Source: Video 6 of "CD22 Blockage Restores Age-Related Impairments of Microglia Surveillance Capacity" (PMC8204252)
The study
The authors image microglia by two-photon microscopy in acutely prepared, living brain slices from CX3CR1-GFP reporter mice, measure how their processes move and how much area they cover, and use this to test the effects of age and of blocking the surface receptor CD22.

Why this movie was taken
It is part of the validation of the slice assay with compounds expected to modulate microglia. Here NBQX, an AMPA receptor antagonist, is applied to the slice at 10 µM; the label is absent in the first frame and present in the last. Microglia express GFP (shown in white on black). One cell is centred, with parts of neighbours around it. By the general methods, the region is hippocampal CA1, more than 80 µm deep, and each frame is a maximum projection of a stack about 60 µm thick with 1 µm steps; the age of this mouse is not stated. 18 frames, clock from 0 to 51 min, so about 3 min per frame. Scale bar 20 µm.

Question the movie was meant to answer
Do the shape and movement of microglial processes change when NBQX is applied, and if so, how and when?

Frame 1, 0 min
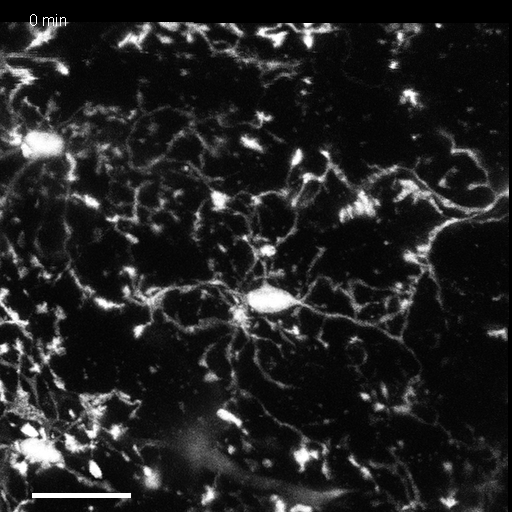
These are microglia, the resident immune cells of the brain, filled with GFP expressed from the CX3CR1 locus. In healthy tissue the microglial soma stays mostly put while its actin-driven processes extend and retract over minutes, sampling synapses, other glia and vessels. In hippocampal slices that surveillance depends on the resting potassium conductance THIK-1; ATP and ADP acting on P2Y12 instead draw processes toward damage, and blocking P2Y12 leaves surveillance intact (PMC5783715).

NBQX blocks AMPA and kainate receptors, and so most fast excitatory transmission. Its effect on microglia is probably largely indirect. In retinal explants, 10 µM NBQX cut arbor area by about a third and process velocity by about a quarter, and ATP was the proposed messenger (PMC3026789). Microglia in spinal slices, however, did not respond to glutamate (PMC2857828), so the outcome here is open.

Before the drug, the central cell is ramified: a compact, elongated soma sends out several thin primary processes that branch repeatedly and reach tens of micrometres into the neuropil. Some branches curve around dark spaces that may hold unlabelled cells. Several processes end in or carry bulbous swellings, which could be sampling endings or a mild reaction to slicing, so this may not be a fully unperturbed state. Neighbouring microglia fill adjacent territories, although apparent contacts may be overlaps in the projection. One frame cannot show motility, so the following drug-free frames must supply that baseline.

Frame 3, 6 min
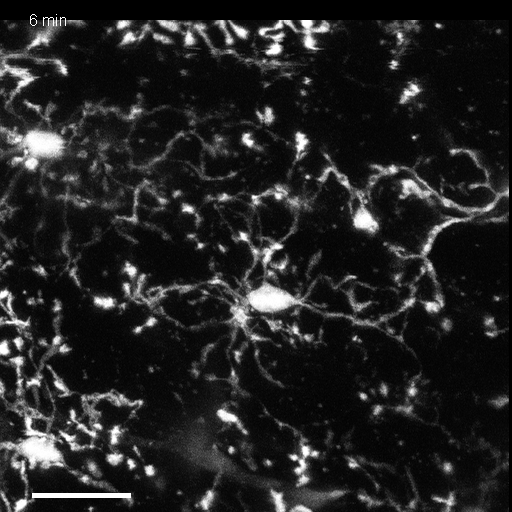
With no NBQX label yet, the microglia are surveying actively, which supplies the motile baseline. Their somata and main branches hold position while fine branches and endings remodel within three minutes, probably through local actin assembly and disassembly.

The neighbour facing the central cell gathers a broad, ruffled ending into a compact bulb on a thin stalk, moving it a few micrometres. Another of its branches gains a swollen tip. The central cell loses a bulb and part of a looping branch on its outer arbor, while a bulb near its soma opens into a branched junction. Beside this, a small ring appears by 6 min, perhaps a process wrapping an unlabelled structure; engulfment is not shown.

Gains and losses occur together, so the arbor is turning over without obvious overall retraction. The swellings form, change shape and disappear, which favours sampling endings over fixed damage, although slicing may still enhance them.

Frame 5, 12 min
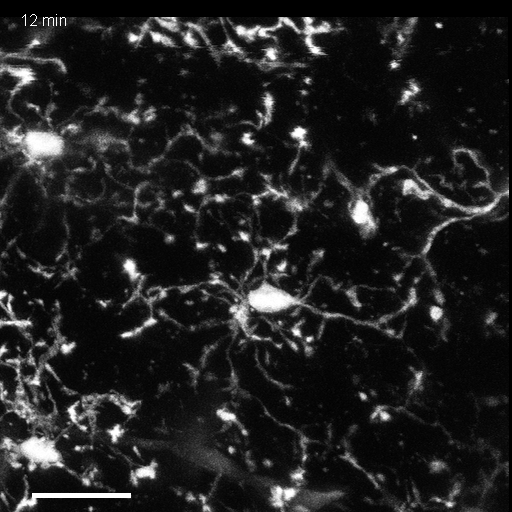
Still without an NBQX label, the microglia keep surveying by rebuilding the ends of their branches on stable somata and main trunks. On the central cell's arm facing the lower neighbour, one short, beaded ending lengthens into a straight rod, advancing about 3 µm in 6 min. Beside it, a bright bulb shrinks to a few beads and then a faint remnant, while a cluster of finger-like tips consolidates into one bulb. Opposite behaviour micrometres apart suggests local control of actin rather than a cell-wide command.

The small ring next to the soma persists at 9 min but has gone by 12 min, leaving a compact swelling. It was therefore a brief structure: a wrap that let go, or a loop that closed or collapsed. Uptake remains unproven.

The lower neighbour keeps its ruffled, arching branch nearly unchanged, while a bulb beside that arch stretches into a curved bar by 12 min, so stable and rapidly changing parts sit side by side in one arbor. Because such changes occur before the drug label, similar bulbs or retractions later cannot by themselves be credited to AMPA receptor block; a sustained shift in rate or balance would be needed.

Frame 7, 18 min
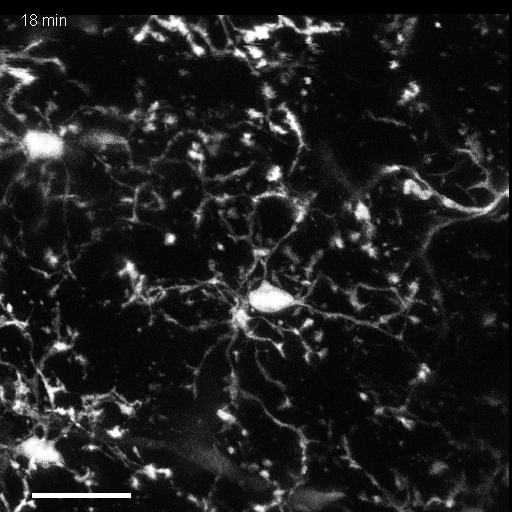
With still no NBQX label, the microglia continue surveying, and the baseline now includes rapid switching between bulbs and extended processes. Above the central cell, a stalked bulb broadens by 15 min and sends out a side arm toward another process. By 18 min it has unfolded into a branched ending reaching about 6 µm farther. The right neighbour's large terminal bulb meanwhile breaks into several lobes and shrinks. Actin redistribution probably reopens such bulbs into fingers, supporting their reading as transient sampling endings.

The central cell also consolidates branches around a rounded dark space, perhaps an unlabelled cell body. A fan of fine tips at its border at 15 min gives way to a thicker, nearly continuous rim by 18 min; a projection cannot prove wrapping. A finger beside it swells into a bulb, whereas the straight rod that had advanced on the opposite arm is lost by 15 min.

The right neighbour's descending branch dims, but it may have partly left the imaged depth. Somata stay put, and gains still accompany losses.

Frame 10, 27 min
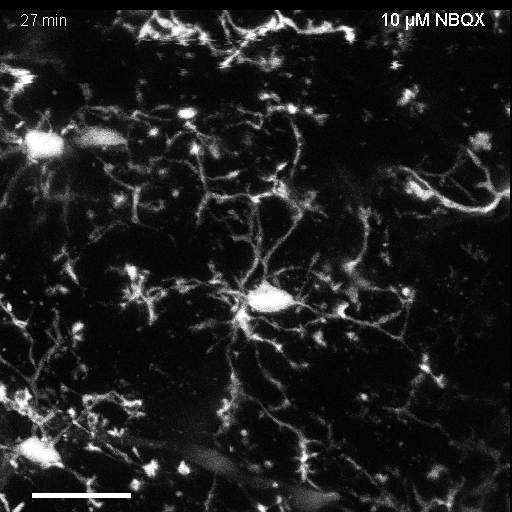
The microglia keep surveying through the first six minutes of labelled NBQX exposure (from 21 min), so the drug has not stopped movement. The central cell turns over its branches at least as fast as before, and its total process length stays within about a tenth of the drug-free level. In retinal explants the same dose shrank arbors within 1 to 3 min (PMC3026789); here the drug may still be diffusing to this depth, or these cells may depend less on it.

Above the central cell, a bulb elongates, splits into two lobes by 24 min and opens into fingers by 27 min. A branch beside it first lengthens by 2 to 3 µm, then abruptly withdraws about 4 µm into a swollen tip. Toward the right neighbour, a row of bulbs gives way to a continuous process about 12 µm long. One of the central cell's lower branches is lost between 21 and 27 min.

Isolated bulbs look fewer by 27 min, but that decline had begun before the drug, so it is not evidence of an early NBQX effect. The right neighbour's descending branch broadens and blurs as it disappears, which fits a change of imaged depth better than retraction. The rim around the dark space thins on one side, so its earlier thickening was temporary.

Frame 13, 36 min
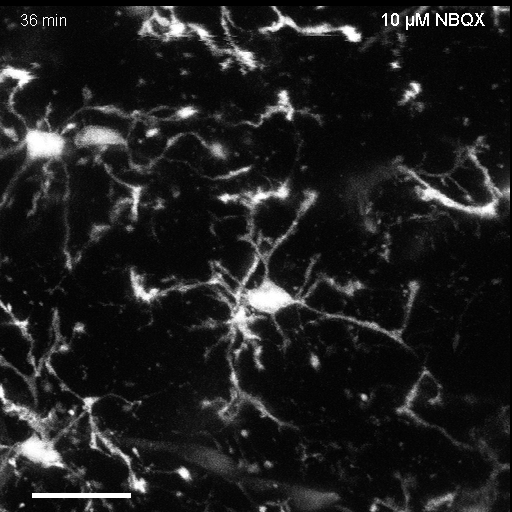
The central microglia is now losing more process than it gains, 9 to 15 min into labelled NBQX exposure, and by 36 min its total process length is roughly a fifth below the drug-free level. Its soma holds still while two slender lower branches thin or break up by 30 min and are gone by 33 min, leaving short, blunt fingers near the soma. The long lower branch first sends out a side arm, then thickens and withdraws roughly 10 µm, mostly after 33 min. Above, the link toward the left neighbour breaks by 33 min, leaving a thick T-shaped ending, and the splayed left tips condense into one bent bar.

This looks like fine-branch retraction with material gathering into stout stubs, probably through actin remodelling. Less activity-driven ATP release could favour it, as proposed for retina (PMC3026789), but in hippocampal slices blocking P2Y12 does not reduce ramification (PMC5783715), so the link is a guess. Drift in depth may hide some branches. Gains continue: a short branch below the left neighbour's soma lengthens by about 4 µm, and the lower neighbour replaces its ruffled arch with thin branches. The left neighbour's long descending process becomes clearer but no longer; its tip draws back about 3 µm.

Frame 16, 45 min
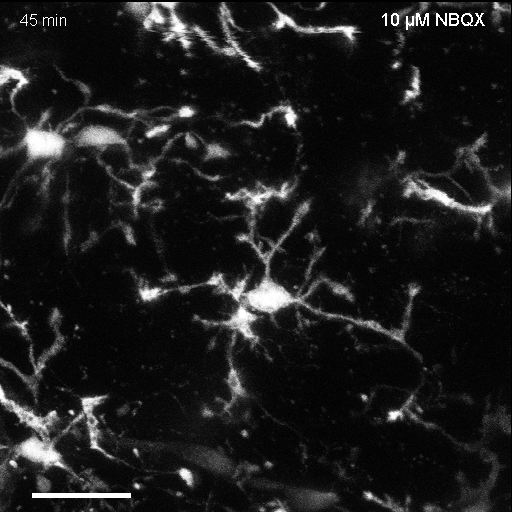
The central microglia keeps simplifying its lower arbor 18 to 24 min into labelled NBQX exposure, yet its processes are far from frozen. A thick process that rose from the soma's left side toward the crossing above withdraws about 5 µm, step by step, into short stubs by 45 min. The long lower branch thins its right fork to a thread, leaving a swollen stump, and most fingers near the soma are lost. A slender branch below the soma is fully extended at 39 min, draws back 2 to 3 µm by 42 min and is mostly gone at 45 min.

Probing also continues elsewhere: the T-shaped ending grows short, fine spikes and becomes lacy, while an ending above it reaches up about 3 µm by 39 min, then collapses into a bulb. The left neighbour's long descending process shortens by roughly 3 µm and its short branch blurs, but a dim, beaded process about 12 µm long appears between this neighbour and the central cell by 45 min, either a gain or a structure entering the imaged depth.

Motility therefore persists with the drug present, although receptor block is not measured here. The central cell still loses branches at about its drug-free rate but builds fewer new ones, so weaker extension, more than faster retraction, tips the balance. Lost activity-driven cues, slice ageing or depth drift could each contribute.

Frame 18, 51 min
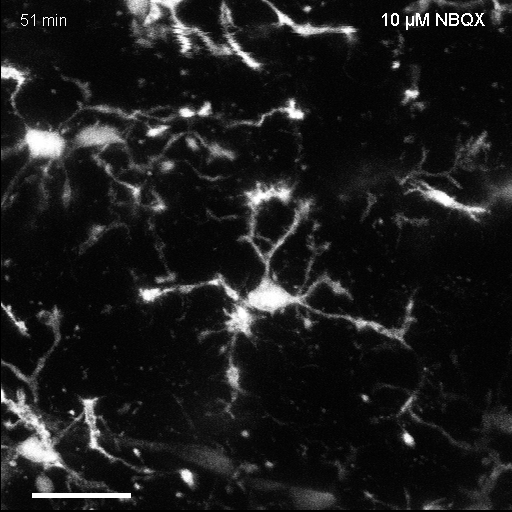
The microglia are still remodelling 30 min after NBQX labelling began, so if the drug has reached its receptors at this depth, fast AMPA-receptor signalling is not strictly required for motility here. The central cell's T-shaped ending loses its left arm, about 4 µm, and bursts into fingers by 48 min, which condense into a spiky bar by 51 min. The stubs left of its soma largely disappear by 48 min, and the hub below rounds into a bristly cluster as its left finger shortens. Such rapid reshaping probably reflects local actin turnover.

The left neighbour's long descending process withdraws roughly 8 µm from 45 min, mostly in the last step, to a swollen tip, while a second bulb forms on its horizontal process. A bulb on the lower right moves about 5 µm and rounds up, so displacement continues too.

Over the movie, somata hold still and movement persists, while the central arbor becomes simpler from about 30 min and ends about 40% below its drug-free process length, with slower addition of new process. Reduced activity-driven ATP release could explain this, but run-down of motility occurs in undrugged spinal slices (PMC2857828), and slice ageing, depth drift and chance remain possible without a matched control or washout.

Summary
Microglia survey brain tissue by holding the soma still while actin-driven branches extend and retract. In hippocampal slices this depends on the resting potassium conductance THIK-1, whereas P2Y12 guides processes to damage (PMC5783715). From 0 to 18 min, without drug, the central cell and its neighbours turned over their branch endings within minutes: bulbs formed, opened into fingers or disappeared, and in the central cell gains roughly balanced losses. NBQX was labelled from 21 min. Movement continued, and at 27 min the central cell still had a wide arbor. From about 30 min the balance tipped toward retraction. Its fine lower branches broke up by 33 min, the long lower branch withdrew, and the link toward the left neighbour was lost. By 51 min the cell kept its soma and several main trunks, but carried about 40% less process length, ending in thick, bristly tips that still changed shape between frames. Less activity-driven ATP release could explain this, as proposed for retina (PMC3026789), but the movie does not measure it, and acute P2Y12 block does not shrink arbors in hippocampal slices (PMC5783715).

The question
Partly. Shape changes after NBQX: the central cell's process length, steady from 0 to 18 min, is within a tenth of that at 27 min, roughly a fifth lower at 36 min and about 40% lower at 51 min, without recovery. The change begins about 9 min after the label appears, later than the 1 to 3 min seen in retina (PMC3026789), and fits slow drug entry or an indirect effect. Movement changes but does not stop: new process added per 3 min falls from about 16 to 20% of the arbor before the drug to 13 to 15% after 30 min, while losses stay near 17 to 21%. Slower extension against continuing retraction therefore accounts for most of the shift. Causation is open. There is no washout or matched vehicle movie; drug-free cells of the same study, measured alike, kept their length, but for only 21 to 27 min. The lower neighbour also loses process after the drug, but part of the left neighbour's decline came before it. Slice ageing or depth drift could contribute.

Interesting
1. Bulbs and fingers interconvert within 3 to 6 min, before and after the drug. Bulbs may be reserves of membrane and actin for new probing. The conversion is fairly certain, its function a guess. Imaging an F-actin reporter with a membrane marker would test it.

2. While long branches are lost, the remaining ends become bristly with short spikes (45 to 51 min). Large-branch motility and fine filopodia may be controlled separately, as other work on microglial cAMP suggests. Confidence is moderate. Faster, finer imaging with vehicle, NBQX and washout, plus cAMP manipulation, would test it.

3. A dimmer oval body beside the left neighbour's soma is absent at 0 min, hazy at 12 min and distinct by 24 min. Its lower edge is cut straight and stays in place while the body brightens, as expected of a cell entering through the last plane of the stack rather than crawling in; over the same minutes a branch of the right neighbour blurs out. Depth drift is therefore likely. Most of it precedes the central simplification, and the central soma and trunks stay bright, so drift alone explains the loss poorly. Confidence is moderate. The original z-stacks or a fixed structural marker would decide.

